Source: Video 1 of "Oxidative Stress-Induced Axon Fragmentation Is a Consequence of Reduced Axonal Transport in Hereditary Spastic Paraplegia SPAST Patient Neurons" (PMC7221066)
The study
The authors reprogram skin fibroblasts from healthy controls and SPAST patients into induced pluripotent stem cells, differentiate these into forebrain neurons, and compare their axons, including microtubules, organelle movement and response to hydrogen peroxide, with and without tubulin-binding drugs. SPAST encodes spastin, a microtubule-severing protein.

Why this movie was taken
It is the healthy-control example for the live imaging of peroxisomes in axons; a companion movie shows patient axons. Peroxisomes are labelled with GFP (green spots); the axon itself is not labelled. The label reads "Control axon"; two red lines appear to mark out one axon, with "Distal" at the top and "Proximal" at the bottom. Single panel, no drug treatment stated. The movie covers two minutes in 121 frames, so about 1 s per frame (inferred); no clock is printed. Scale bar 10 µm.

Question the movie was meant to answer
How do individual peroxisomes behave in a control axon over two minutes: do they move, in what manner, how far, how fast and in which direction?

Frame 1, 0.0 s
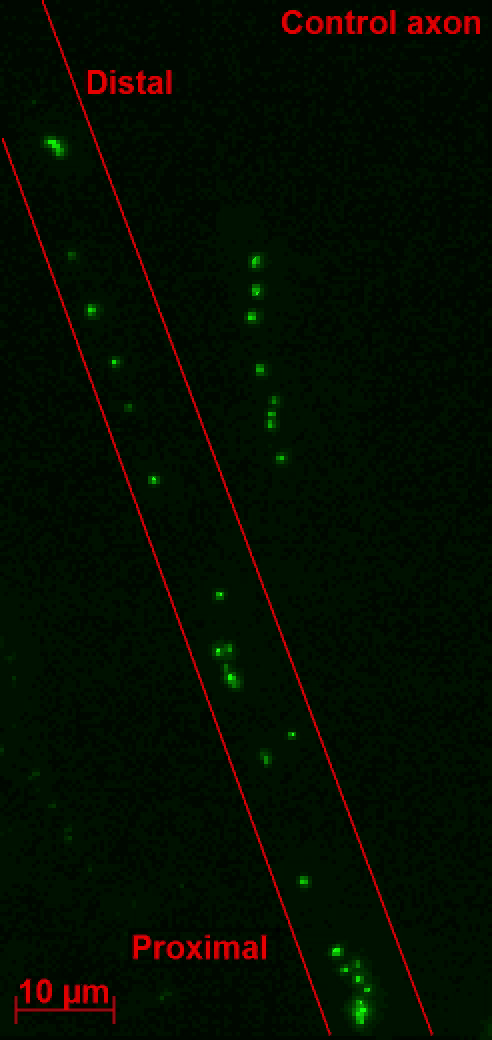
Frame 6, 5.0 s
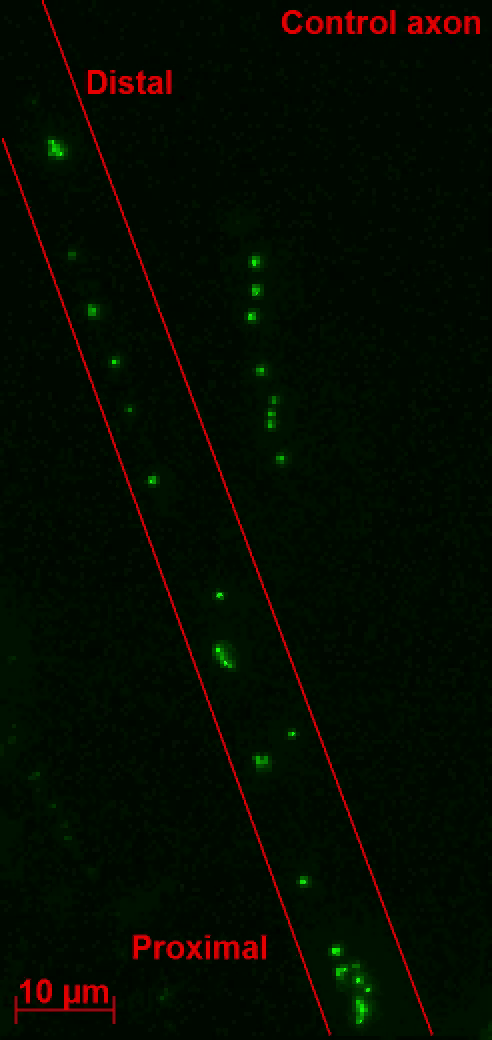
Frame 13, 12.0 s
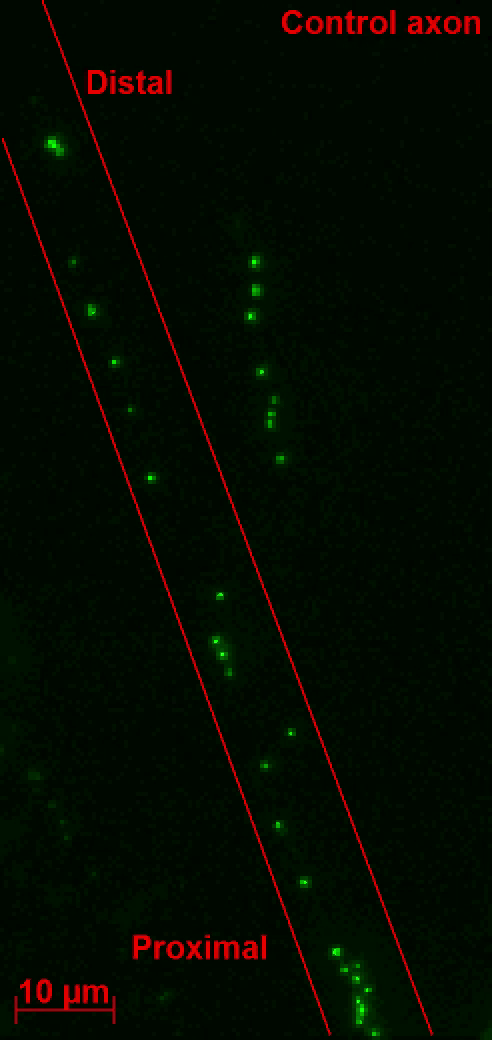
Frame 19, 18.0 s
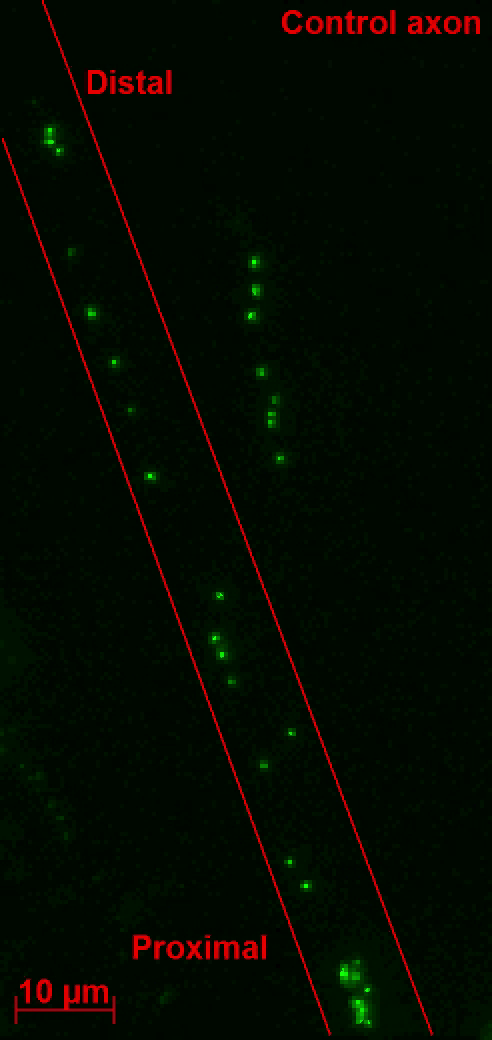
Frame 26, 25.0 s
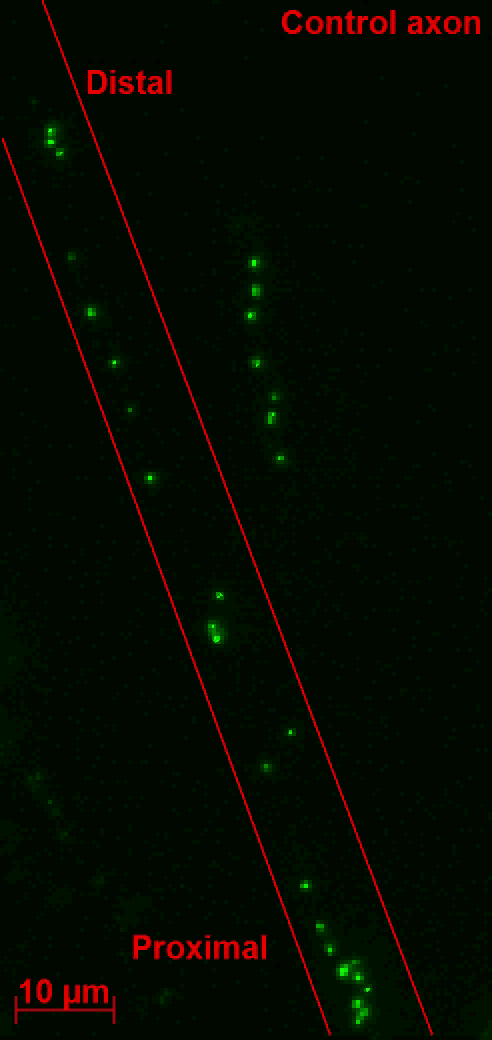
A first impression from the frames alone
The most immobile peroxisomes lie off the transport lane, roughly on a second straight line, so some 'bypasses' may be two neurites crossing. Seen: these four peroxisomes keep their places within roughly 0.5 µm from 0 to 120 s. They fall approximately on one straight line that crosses the movers' path at a shallow angle and diverges from it proximally. The distal runner (about 61 s) and the proximal runner (about 92 s) pass the second one on the same side, about 1-2 µm away. The mid-axon one is about 1.7 µm off the lane and the most proximal about 3 µm off. Known: thin cultured axons are often under 1 µm across, and the guide lines are far wider than one axon. Inference: a second neurite with static peroxisomes may share the marked strip. If so, the parked fraction of this axon and the number of true same-axon bypasses are overestimated. A wide varicosity or a short side branch is the alternative.

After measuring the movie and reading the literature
Three parked peroxisomes sit beside the axon's traffic lane
In one control movie, three of eight parked peroxisomes sit 1.5 to 3.4 micrometres to the same side of the single path used by all moving ones, so at least the farthest may lie in an unseen second nerve process or branch, but with no label for the nerve's outline this was not tested.

Whether these peroxisomes sit in a second neurite cannot be settled here: the movie has no label for the axon's outline, and the straight-line argument failed its test. What follows is from one control axon.

Every long-range peroxisome runs along one sinuous lane. Its lateral spread is about 0.3 to 1.1 µm in most places and 1.5 µm in one sparse bin. The field does not drift. Of eight parked or near-parked peroxisomes measured, three stand to the same side of this path: two at about 1.5 µm and one at about 3.4 µm. The fourth spot the first reader named is 0.33 µm from the centreline, at the lane or its edge; it matches the authors' P1, their example of local Brownian motion. Both runners do pass the distal off-lane spot on the same side, at 1.06 and about 1.7 to 1.9 µm.

"Most immobile" holds for two of the four. These move a median 0.04 and 0.06 µm in ten seconds, like the static row in a neighbouring neurite; parked peroxisomes on the lane move 0.11 to 0.40 µm. The farthest moves 0.16 µm, no less than some on the lane, and steps about 1 µm towards the cell body at 45-48 s. Three against five spots is suggestive at most.

The four spots fit a line within 0.21 µm, but random same-side offsets fit about as well 38% of the time, and 13 of 70 sets of four are at least as straight.

For the farthest spot, a separate process or a side branch is the likeliest reading, inferred from its offset. Nothing was detected between it and the mid-axon spot in 121 frames, where an inserted dim spot was recovered every time; yet that silence is also what an absence of any neurite would give. Its small movement follows neither the line nor the lane. For the two nearer spots a locally wide axon explains the data as well. The authors chose axons whose first 120 µm was clear of other neurites, although Figures 3 and 5 show crossing axons in such cultures.

Figure 4D plots the off-lane spots without discussion in the text read, and seems to include a fixed single-pixel speck as a peroxisome (matched by position). The patient movie could not be tested. Static peroxisomes, tethering near the membrane and passing of stalled organelles are known. What remains is a caution: up to three of the eight parked peroxisomes here may not belong to this axon.

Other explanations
1. Wide axon or varicosity with peroxisomes parked at the edge (about 45% for S2 and S3, 15% for S4). For: the two movers past S2 run about 0.8 µm apart; the lane is about 1.1 µm wide at y=640-680; S2 is only about 0.3 µm off the straight chord S1-D, so the movers detour there. Against: 3.35 µm at S4, with no consistent haze towards the lane; diameter itself untested.

2. Side branch or stub at S4 (part of the 65%). For: nearby lane resting place P; S4 shifts about 1 µm on its own. Against: nothing was seen moving between S4 and the lane. Cannot be separated from a second neurite.

3. Different neurites or debris for each off-lane spot, aligned by chance (about 20%). For: the null test of the line. Not excluded.

4. Artefact such as drift, hot pixels or repeated frames (below 3%). Against: drift 0.2 px or less; S2-S4 are multi-pixel and shift sub-pixel. A real fixed single-pixel speck near (117,428) stays at 26-27 grey levels.

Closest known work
Nearest: PMC7221066 (opened), Fig. 4D: same field, off-lane spots drawn, not discussed. Left as new here: measured lateral offsets and mobility for 8 spots in 1 axon, and the caution that up to 3 may not belong to it.

PMC6307868 (opened, passages): hippocampal peroxisomes, about 60% static or oscillating; tethering near the plasma membrane suggested under ACBD5 overexpression. Same: parked peroxisomes. Differs: no offset from a transport lane in the passages read.

PMC4882512 (opened, passages): same group, processes 0.5-1 µm wide, an immobile example peroxisome. Differs: olfactory cells, no lateral analysis seen.

PMC6823667 (opened, passages): review of cargo passing stationary organelles. Differs: not peroxisomes or crossing neurites. It cites Che 2016, not opened.

PMC6233479 and PMC6692109 (opened, passages): axon bundles mentioned; particles assumed to move along one path. Neither addresses static cargo in an overlapping neurite in the passages read.

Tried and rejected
- Neurite outline from averaged low grey levels: none.
- Directional halo around S4: no consistent asymmetry.
- Collinearity as evidence for one neurite: came out against.
- Line beyond S4: steady 27-33 grey levels, contaminated by guide line and corner haze, unused.
- Corridor S3-S4: raw maximum 27 grey levels against 21 in the empty corridor and 255 in the lane; 0 peak-finder hits, injection control 121/121.
- Mobility: n=3 vs 5, only the 1 s lag below 0.05, uncorrected.
- Off-lane speck opposite S2: fixed single pixel, not a counterexample.
- Bias in the paper's mean speeds: cannot be estimated from one movie.

